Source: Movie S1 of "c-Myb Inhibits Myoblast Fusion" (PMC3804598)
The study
The authors isolate single living muscle fibres from the extensor digitorum longus muscle of four-week-old female BALB/c mice. Each fibre keeps its satellite cells (muscle stem and progenitor cells) beneath the basal lamina. They culture the fibres on Matrigel, and also use the mouse myoblast line C2C12, to test what c-Myb does in these cells.

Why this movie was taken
It is the basic description of the fibre culture, with no virus or other treatment described. Fibres are in growth medium (the paper gives 10% horse serum and 0.5% chick embryo extract). The view is a single greyscale transmitted-light panel with no fluorescent marker, 10x objective, 37°C, 5% CO2. Filming starts at day two of culture. The caption gives one image every 3 min for 5 days, but the clock in the last usable frame reads 1 day 15 h 27 min, so the exact span is unsure. Scale bar 100 µm.

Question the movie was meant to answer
How do an isolated muscle fibre and the cells associated with it behave over time in this culture?

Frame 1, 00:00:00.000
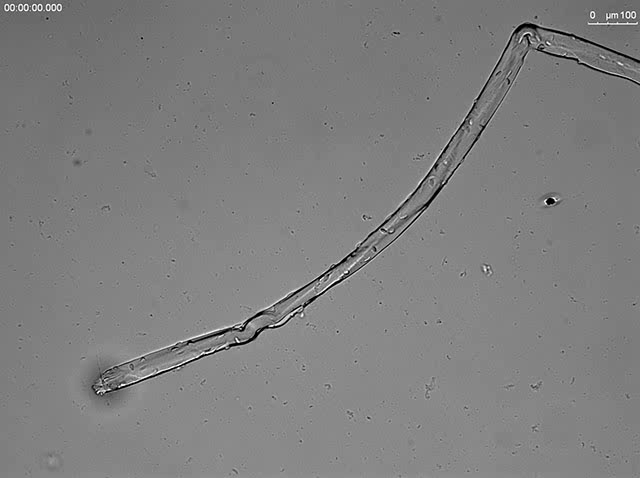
The system is a single muscle fibre, one long multinucleated cell, with its satellite cells lodged between its plasma membrane and the basal lamina. In resting muscle these stem cells are quiescent. In other fibre cultures, isolation injury and serum and embryo-extract growth factors activate them: they switch on MyoD, enter the cell cycle within a day or two, and become motile. Their progeny can then cross the lamina, crawl onto the matrix, divide, and later differentiate and fuse or return to quiescence. The movie asks how fibre and progenitors behave over this period.

At this point, two days into culture, the fibre still seems intact: it is long, slender and translucent, whereas a fibre that has lost calcium control hypercontracts into a short, dense, irregular mass. Its sharp bend and the smaller kink are probably handling damage, and its one visible end is ragged. Small oval or elongated profiles along its surface could be satellite cells or the fibre's own myonuclei, which unlabelled transmitted light cannot separate. The surrounding Matrigel carries almost no cells, only one compact, dark body off the fibre that may be an isolated cell or debris. Outgrowth has therefore barely begun, if at all, and any activated progenitors are probably still on the fibre.

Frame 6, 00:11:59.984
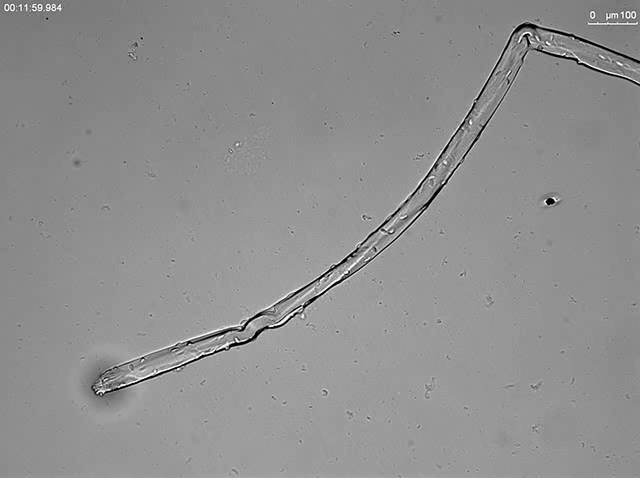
The fibre and its associated cells did not visibly change over these 12 minutes. The fibre keeps its length, width, bend and kink, so it is neither hypercontracting nor relaxing out of the damaged shape. Brief twitches between images cannot be excluded.

The oval profiles on the fibre, including the small bump projecting beside the kink, hold their positions, and no cell has crossed onto the Matrigel. In other fibre cultures, activated satellite cells crawl at tens of micrometres per hour, so this interval would allow only several micrometres of travel. The stillness therefore fits either anchored myonuclei or satellite cells that are not yet moving fast, and does not tell us whether they have entered the cell cycle. The compact body off the fibre also stays put without spreading or extending processes. A faint granular patch newly visible on the matrix is probably loose material, since no cell was seen arriving there.

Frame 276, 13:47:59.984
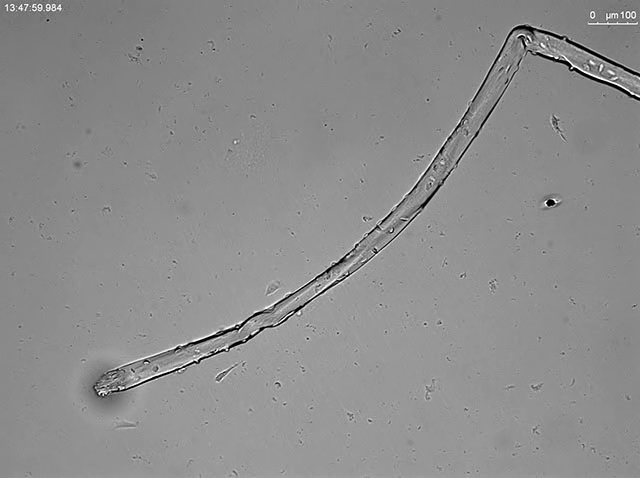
Progenitors are leaving the fibre, becoming migratory and already dividing. By about 5 h, one cell stood off the kink, still joined to the fibre by a thin process. It spread, rounded up by 07:48 and cleaved into two tight round daughters by 08:00-08:12. Both daughters then moved against the fibre and were gone from that patch by about 10:36, so they boarded it soon after cytokinesis. An elongated cell crossed the fibre nearby at 11:24-12:00 and stepped off below by 12:24; another emerged above the kink by 13:24. Both are probably these daughters.

Near the ragged end, a spread cell was replaced by a two-lobed round body at the field edge by 09:36. It respread as two cells whose connecting bridge broke near 11:36, probably a second division; one of the two then left the view. The cell beyond the bend stayed round for over 4 h, long for mitosis, then elongated without dividing, which suggests slow attachment and polarisation.

Four spread or elongated cells now lie on the Matrigel, where there were none. They are probably activated satellite cells that crossed the basal lamina and gripped the laminin-rich matrix through integrins, though fibroblasts cannot be excluded. Emigration and division both feed the increase. The fibre remains intact and its kink has softened. The compact body still has not moved, so it is probably dead or debris.

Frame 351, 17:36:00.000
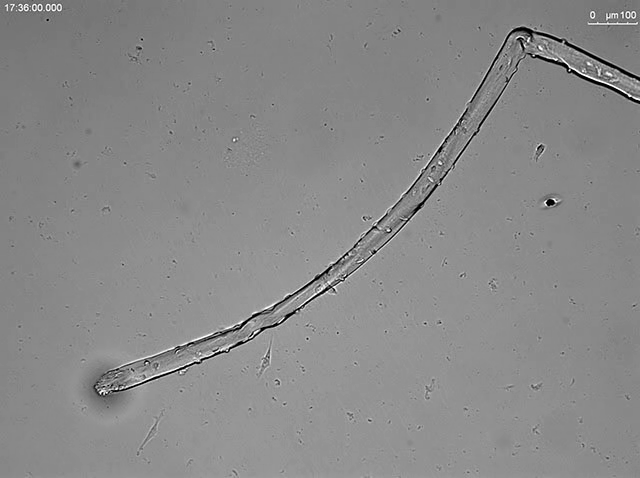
The progenitors are now shuttling between matrix and fibre, so outgrowth is not one-way. The cell above the kink elongated until its tip touched the fibre by 14:24, then moved across it. A cell on the opposite side at 16:48, probably the same one, is again partly overlapping the fibre now. This supports the earlier idea that a cell can climb back, although crawling over the fibre and squeezing beneath it look alike here.

The cell below the fibre rounded up beside it at 15:00, contacted its edge, then left as a spindle by 16:48. Rounding could mean mitosis, but no daughter pair is visible, so retraction while repolarising is likelier.

The two other cells alternate between compact and stretched forms with modest displacement. This fits actomyosin-driven protrusion and rear retraction, with adhesions repeatedly made and released. Four cells remain off or at the edge of the fibre, so migration, rather than visible proliferation, dominates. None has visibly fused, and the fibre remains intact.

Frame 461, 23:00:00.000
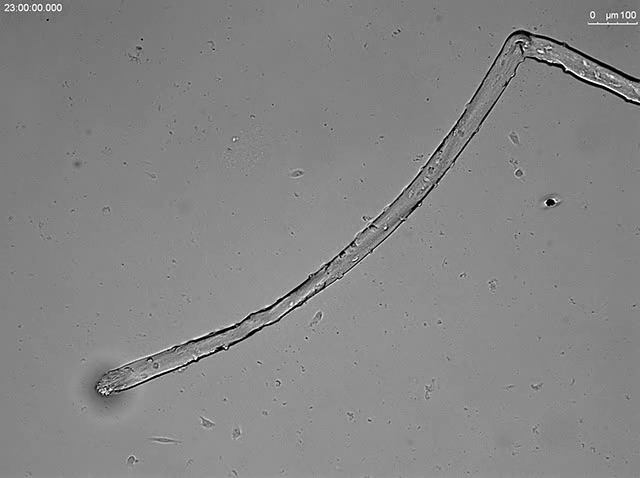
The progenitors enter another round of mitosis, and cells off the fibre double from four to eight. The cell crossing near the kink emerged on the opposite side by 18:24 and was a tight pair of round bodies at the fibre's edge by 18:48, separating by 19:24. The cell below the fibre rounded up at about 19:12, was a pair by 19:36 and had parted by 20:36. The cell beyond the bend was round from 19:12 and two-lobed by 20:00; its daughters drew together again near 21:12 before parting at about 22:00. The cell near the ragged end divided last, a pair by 21:12 after some two and a half hours round, so its division was slow or preceded by detachment.

Three of these probably descend from the divisions at about 8 and 9.5 h, which gives a cycle of roughly 11-12 h. In other fibre cultures, second divisions follow the first by 10 h on average, with a wide spread and no synchrony (PMC3157006). Four divisions within about two and a half hours are therefore unusually close, probably through common ancestry.

Rounding reflects cortical tension and reduced adhesion; most daughters respread and disperse within about an hour. One daughter from near the kink returned to the fibre and is now on its other side, so shuttling continues after division. The fibre stays intact, with no visible fusion.

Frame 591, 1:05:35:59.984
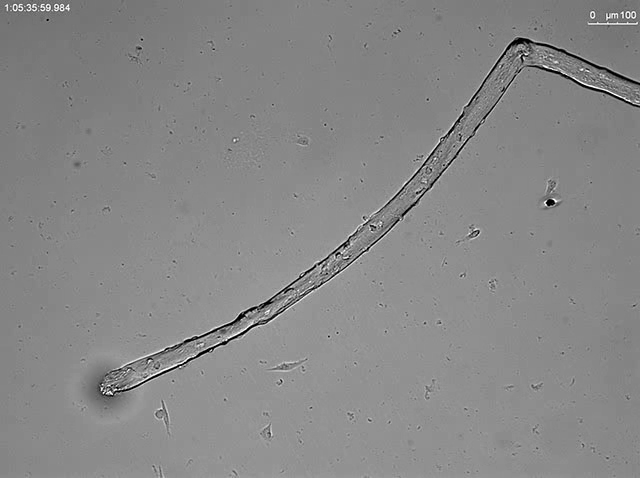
The progenitors have moved from division into dispersal. About eight cells remain off the fibre, a few near the field edge, and no new daughter pair is evident, consistent with interphase after the recent mitoses.

Each cell alternates between a compact form and a polarised spindle, moving up to tens of micrometres per hour with frequent turns. This suggests exploration rather than travel along a stable gradient, probably as Rac-driven protrusions compete and actomyosin retracts the rear. The cell below the fibre extended a tip toward it by about 27:24, then turned away without boarding, so contact or proximity does not commit a cell to return.

Near the ragged end, a round cell now abuts a spindle; separate outlines give no evidence of fusion. Beyond the bend, one daughter brushed the dark body and moved on, and another now touches it; the body itself remains inert. The fibre has shifted slightly at its bend but stays slender, so it has not hypercontracted.

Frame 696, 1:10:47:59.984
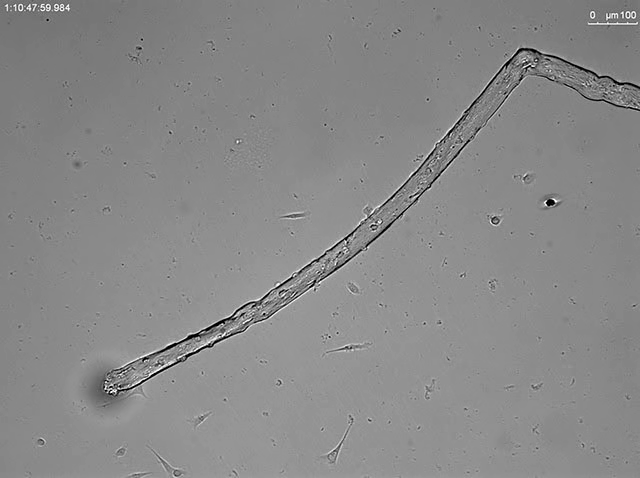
The progenitors are in a further round of division, and cells off the fibre or at its edge rise from about eight to about thirteen. Below the kink, one cell rounded by 31:24 and was two-lobed by 31:48. Its daughters drew apart on a thin cytoplasmic bridge at 32:12-32:24 and became two spindles by 32:36, so cytokinesis there is clear. Above the fibre, another spindle was round by 32:00, a joined pair by 32:24 and separate by 33:12; one daughter now touches the fibre. If both parents descend from the division near the kink, their cycle took roughly 13 h, plausible for proliferating myoblasts. At the field edge beyond the ragged end, a round cell became a pair by 31:36, and arrivals from outside the field may also contribute there.

Beyond the bend, one cell rounded at 33:00 and re-elongated without dividing, so rounding alone does not mark mitosis. The round and spindle cells near the ragged end gave way to separate cells, not a fused one.

The fibre's far arm has become scalloped and its bend has shifted, probably from local contraction or early loss of integrity, but it has not collapsed.

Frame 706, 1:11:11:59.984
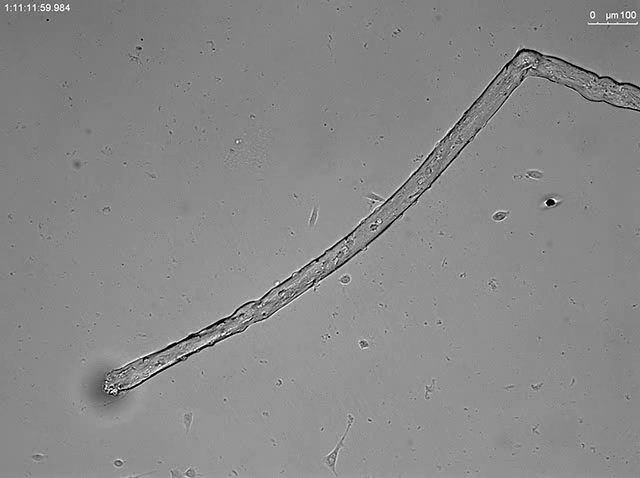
The progenitors are cycling through retraction and repolarisation, with no clear new division. The spindle above the fibre drew into a compact body near one of its ends within 12 minutes, then extended along a new axis nearly perpendicular to the first. Its centre moved about 40 µm in 24 minutes, so short bursts exceed the tens of micrometres per hour noted earlier. Such a fast turn probably reflects actomyosin releasing the rear adhesions before a new protrusion wins.

Neighbours are out of phase. The two cells beyond the bend spread and lengthen, whereas the long spindle below the fibre loses its processes and the cell below the kink rounds up closer to the fibre. Either could be entering mitosis, but the quick recovery above the fibre makes ordinary retraction equally plausible.

The cell at the fibre's upper edge elongates without leaving it. The flattened cell under the ragged end is no longer visible, so it probably slipped onto or beneath the fibre, whose shape is unchanged.

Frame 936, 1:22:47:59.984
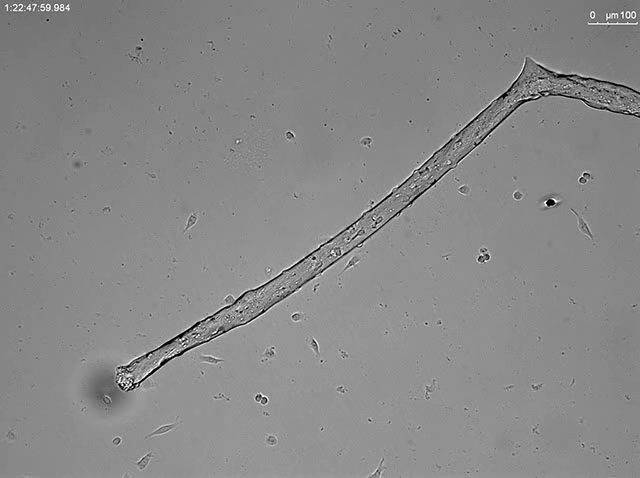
The progenitors are proliferating faster than they leave the view: cells off the fibre or at its edge rise from about thirteen to about twenty-five. Beyond the bend both resident cells divided, the lower one by 35:36 and the upper one by 37:00, some 16-17 h after the division there at about 20 h. Four dispersed cells resulted. One cell in this area was a pair by 44:36, and two more are pairs now. If these are the same family, the new cycle took only about 8-11 h. In other fibre cultures later cycles also shorten, to about 8 h (PMC3157006). Below the fibre, a round cell became a pair by 44:36 and another pair is visible now. Daughters separate and respread, with no visible fusion, consistent with growth medium favouring proliferation.

One of the dividing cells beyond the bend had crawled onto the patch of loose granular material at about 44:24 and carried some away. It then rounded, so its two daughters now sit with a clump of debris as a tight group of three. Carrying debris did not stop mitosis.

The fibre is pulling away from its old corner. A point grows at the outer bend from about 37 h, while the ragged end draws inward roughly 30 µm and the fibre straightens. This suggests shortening against a local anchorage, probably through the lamina. The far arm's scallops have partly smoothed, making early loss of integrity less likely.

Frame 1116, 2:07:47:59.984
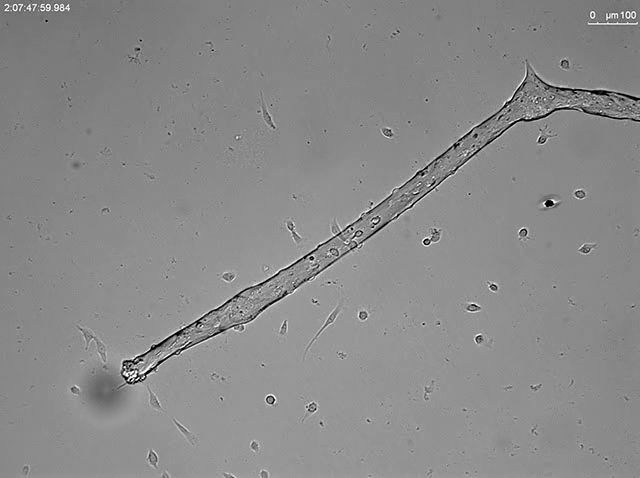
The progenitors continue to multiply and disperse, but net gain slows: cells off the fibre or at its edge rise from roughly twenty-five to about thirty over 9 h. Beyond the bend, one pair had separated by 47:24, and another cell rounded and was a tight pair by 48:24. A two-cell pair beside the dark body at 51:12 later dispersed; it could be daughters or a chance meeting. More cells now occupy the matrix above the fibre. Neighbours touch and part, with no visible fusion.

The two daughters that shared a clump of debris respread by 47:36. One left at once, and the other dragged the clump, then released it as a string of fragments and moved off by about 49:24. The fragments are therefore shed material, not a dying cell. A different cell reached the string at 50:36 and was carrying it by 51:24, so motile progenitors repeatedly gather and drop loose matter, probably because it sticks to their surface as they crawl; uptake cannot be seen here.

The fibre keeps withdrawing from its tethered corner. The inner bend shifts about 35 µm while the point stays nearly fixed and narrows, and the ragged end retreats about 20 µm. This supports slow shortening against an anchorage, without hypercontraction.

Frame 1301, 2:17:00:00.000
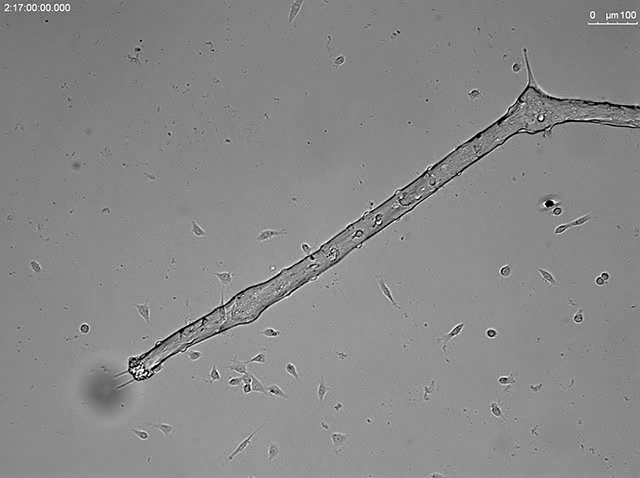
The progenitors keep multiplying, and some now gather into contact: cells off the fibre or at its edge rise from roughly thirty to about forty. Divisions are plain early in the interval: beyond the bend, a round cell was two tight daughters by 57:00, and above the fibre another was a pair by 57:12. Also beyond the bend, a cell still round at 63:24 is now a tight round pair, probably a further mitosis. The nearby end-to-end spindles are probably a meeting, because that small area held three cells before and after they touched.

Near the ragged end, about seven cells form a loose cluster that built up after about 61–62 h. Local division, migration and cell adhesion could all contribute. Their outlines remain separate, so contact is not yet evidence of fusion.

The fibre keeps shortening. Its inner bend shifts about 25 µm, the corner thins into a strand, and the retreating end trails two fine strands, supporting anchorage at several sites. The corner strand's tip now lies some 20 µm farther out, however, so its attachment is not strictly fixed; an adherent cell or stretched lamina or membrane may be involved.

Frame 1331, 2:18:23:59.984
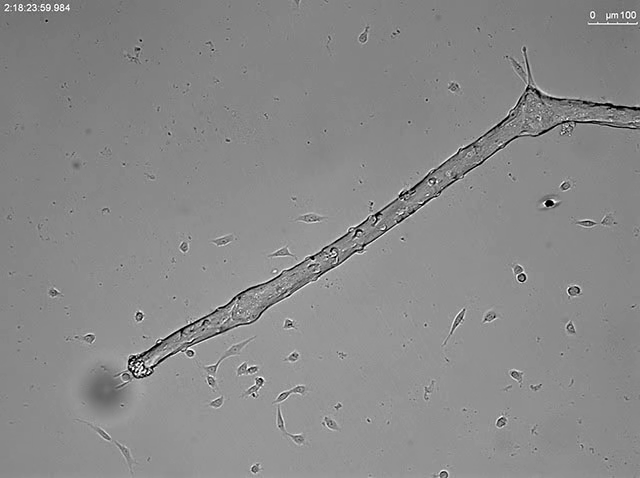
The progenitors are mainly rearranging their contacts; their number stays near forty, with no clear new mitosis. The cluster near the ragged end loosens into a chain and several small doublets, so its adhesions were transient. Beyond the bend, a round cell and a spindle converge by about 66 h and form a close doublet, confirming that a pair need not be sisters. The end-to-end spindles stay in contact but keep separate outlines. The nearby round pair lasts over an hour, then appears as one larger body; overlap is likelier than fusion, but unlabelled light cannot tell.

Traffic with the fibre continues. The spindle below it shortens, reaches its edge by 66:12 and merges with its outline, probably boarding. At the bend's lower edge, a granular body emerges, perhaps a departing cell carrying debris or one blebbing as it dies. Another progenitor elongates beside the corner strand, possibly guided by it. The fibre itself barely changes, consistent with its slow shortening.

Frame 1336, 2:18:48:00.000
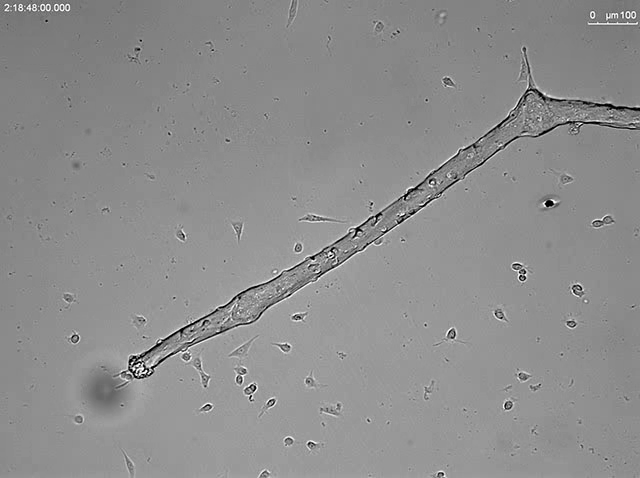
The progenitors are separating again while at least one probably divides. Beyond the bend, the round member of the round-and-spindle doublet is replaced within 12 minutes by two small bodies, giving three in contact, so it was probably in mitosis beside an unrelated neighbour. The end-to-end spindles draw together as two compact bodies, still with separate outlines. Near the ragged end, a touching pair stretches and then parts to about 95 µm, so these contacts remain brief.

Below the fibre, a spindle shortens and then sprouts two opposed processes while its body advances about 30 µm, consistent with rear release and competing protrusions. The cell beside the corner strand now aligns and overlaps with it, strengthening the guess of contact guidance.

A bump on the fibre's lower edge flattens and seems to reappear about 40 µm along it, probably a crawling progenitor rather than an anchored myonucleus. The granular body stays against the fibre and shrinks, making departure less likely. The fibre itself is unchanged.

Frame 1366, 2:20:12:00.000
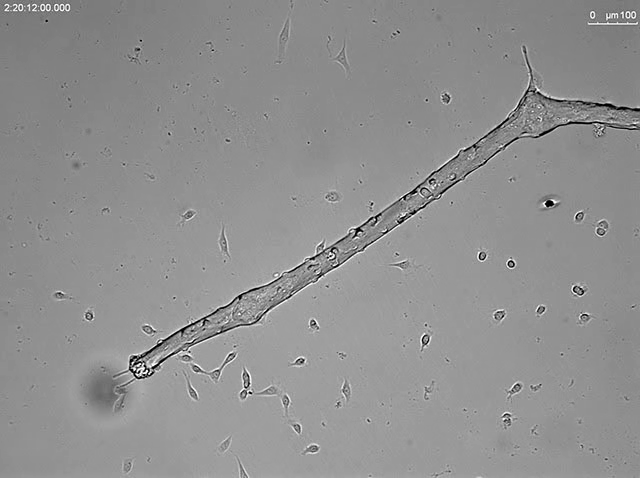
The progenitors make and break contact repeatedly without fusing, and one leaves the fibre. The bump on the fibre's lower edge emerges within 12 minutes as a spindle, detaches, and now sits roughly 70 µm out, confirming it as a migrating cell rather than a myonucleus. Above the fibre, another cell has probably reached its edge, and the cell on the corner strand has slid to its base, so traffic still runs both ways.

Beyond the bend, the three-cell group separates one by one into three distinct cells, supporting the inferred mitosis. The end-to-end spindles part and later overlap again, and the larger body once more shows two lobes; both argue against fusion. One cell moves to the dark body, touches it and passes on, about 80 µm overall.

Near the ragged end, cells link into loose chains, suggesting weak, rapidly renewed adhesions. The granular body moves steadily about 50 µm along the fibre, then stalls. I now favour a live cell carrying debris over one simply dying in place. Numbers stay near forty and the fibre's shape is unchanged.

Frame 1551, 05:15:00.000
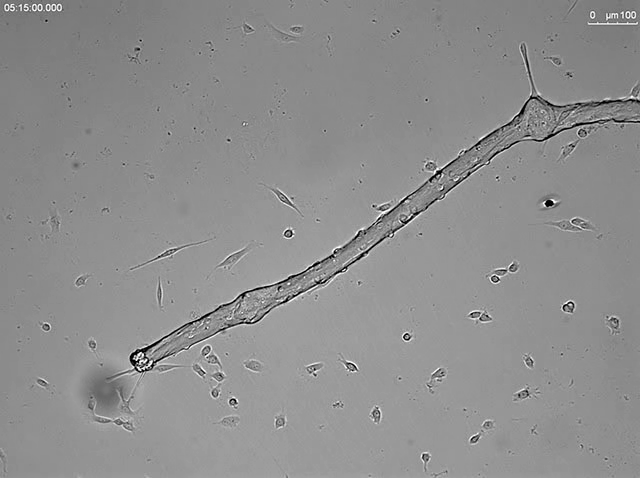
The progenitors continue to increase slowly, from near forty to about fifty off the fibre or at its edge. The clock restarts midway, but cells and fibre hold their places across the restart, so recording was nearly continuous and this spans about 9 h. Arrival and division both probably contribute: beyond the bend, one cell was round at 00:27, two-lobed by 01:15 and a joined pair by 01:39, a likely mitosis.

Individual states are diverging. Above the fibre, several cells stretch into long spindles, one nearly 190 µm from tip to tip; this could be strong polarised migration or early differentiation. By contrast, one round cell above the fibre and another below it keep nearly the same positions for about 5 h without dividing, so prolonged rounding there probably reflects weak adhesion or declining health rather than mitosis. The compact two-lobed pair beyond the bend likewise neither respreads nor parts.

Near the ragged end, loose chains repeatedly rearrange. Several cells now gather around a trailing strand, perhaps using it as an adhesive guide. Beyond the bend, neighbouring spindles touch but retain separate outlines.

The fibre bows and its far arm pivots, with little further shortening. It remains slender, so these shifts suggest changing anchorage tension rather than hypercontraction.

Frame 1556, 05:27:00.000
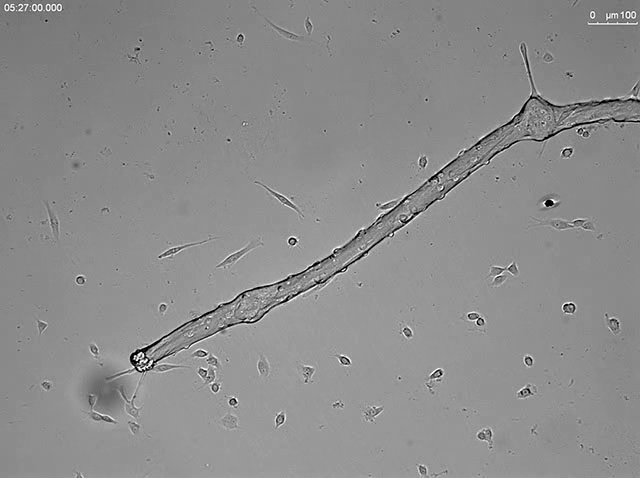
The progenitors are mainly repolarising, and the longest one now looks like a migrating cell rather than an early differentiating one. Its trailing end draws in by roughly 60 µm in 12 minutes while its leading tip and body advance only about 10 µm, probably because myosin-driven contraction pulled the tail free once its rear adhesions released. The thin spindle beside it collapses into a compact, round body about 30 µm nearer the fibre, a change too ordinary here to call mitosis.

I should soften the suggestion of declining health: the long-rounded cell above the fibre shifts about 20 µm, and the one below it puts out a spread margin, so both may be weakly attached but alive.

At the bend's lower edge, a rounded cell is replaced by two small, touching bodies, possibly a division. Around the trailing strand, one cell parts from the chain, so contacts remain brief. The fibre is unchanged.

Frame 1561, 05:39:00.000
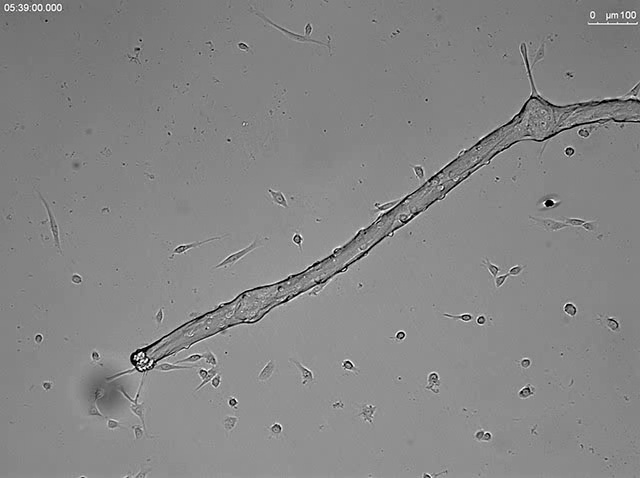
The progenitors keep repolarising out of phase, each apparently setting its own balance of protrusion and retraction. Above the fibre, the spindle nearest its middle draws in both ends, shrinking from about 125 to 55 µm around a nearly stationary body, probably as actomyosin contracts and both sets of adhesions release. Over the same 12 minutes, the far spindle beyond the ragged end lengthens to roughly 140 µm. The long-rounded cell above the fibre shifts about 10 µm and sends out a thin process, further evidence that it is alive.

Beyond the bend, a touching pair parts to about 40 µm. The two small bodies at the bend's lower edge now appear as one, so the possible division there is doubtful. Farther below, two cells that were already in contact round up side by side; they are neighbours that met, not new daughters, so a compact pair alone does not show mitosis.

A cell stretches alongside the corner strand, and another bulges from the fibre's lower edge but has not detached. The fibre is unchanged.

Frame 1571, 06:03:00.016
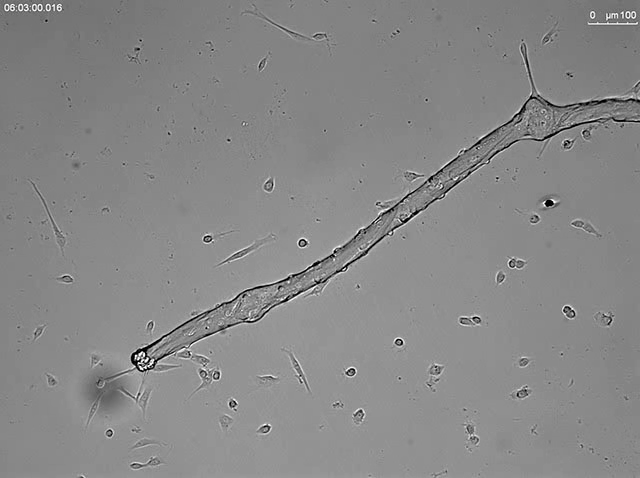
The progenitors are mostly migrating, and no division is clear in this interval. Beyond the bend, the large round body shows two lobes by 05:51 and a tight pair by 06:03, but this is not a fresh mitosis. The same body was already two-lobed an hour or two earlier and has alternated between one and two outlines since about 65 h on the first clock, as its cells turn and overlap. It is therefore probably a long-lived pair, perhaps sisters that never respread. In other fibre cultures, daughters that divide out of the plane of the fibre surface stay together for about 8 h on average (PMC3157006).

Above the fibre, one spindle's body slides about 65 µm into its leading process while the tip gains only about 20 µm. This suggests a well-anchored front and myosin contraction pulling the rear and nucleus forward. The long-rounded cell withdraws its thin process, so that protrusion was only a probe. Below the fibre, a spindle lengthens from roughly 70 to 110 µm as a spiky neighbour gathers into a compact oval.

Other contacts stay exchangeable: near the dark body, one cell stretches away from two neighbours and detaches, leaving a doublet. The cell beside the corner strand also leaves it, so any guidance there is temporary. The fibre is unchanged.

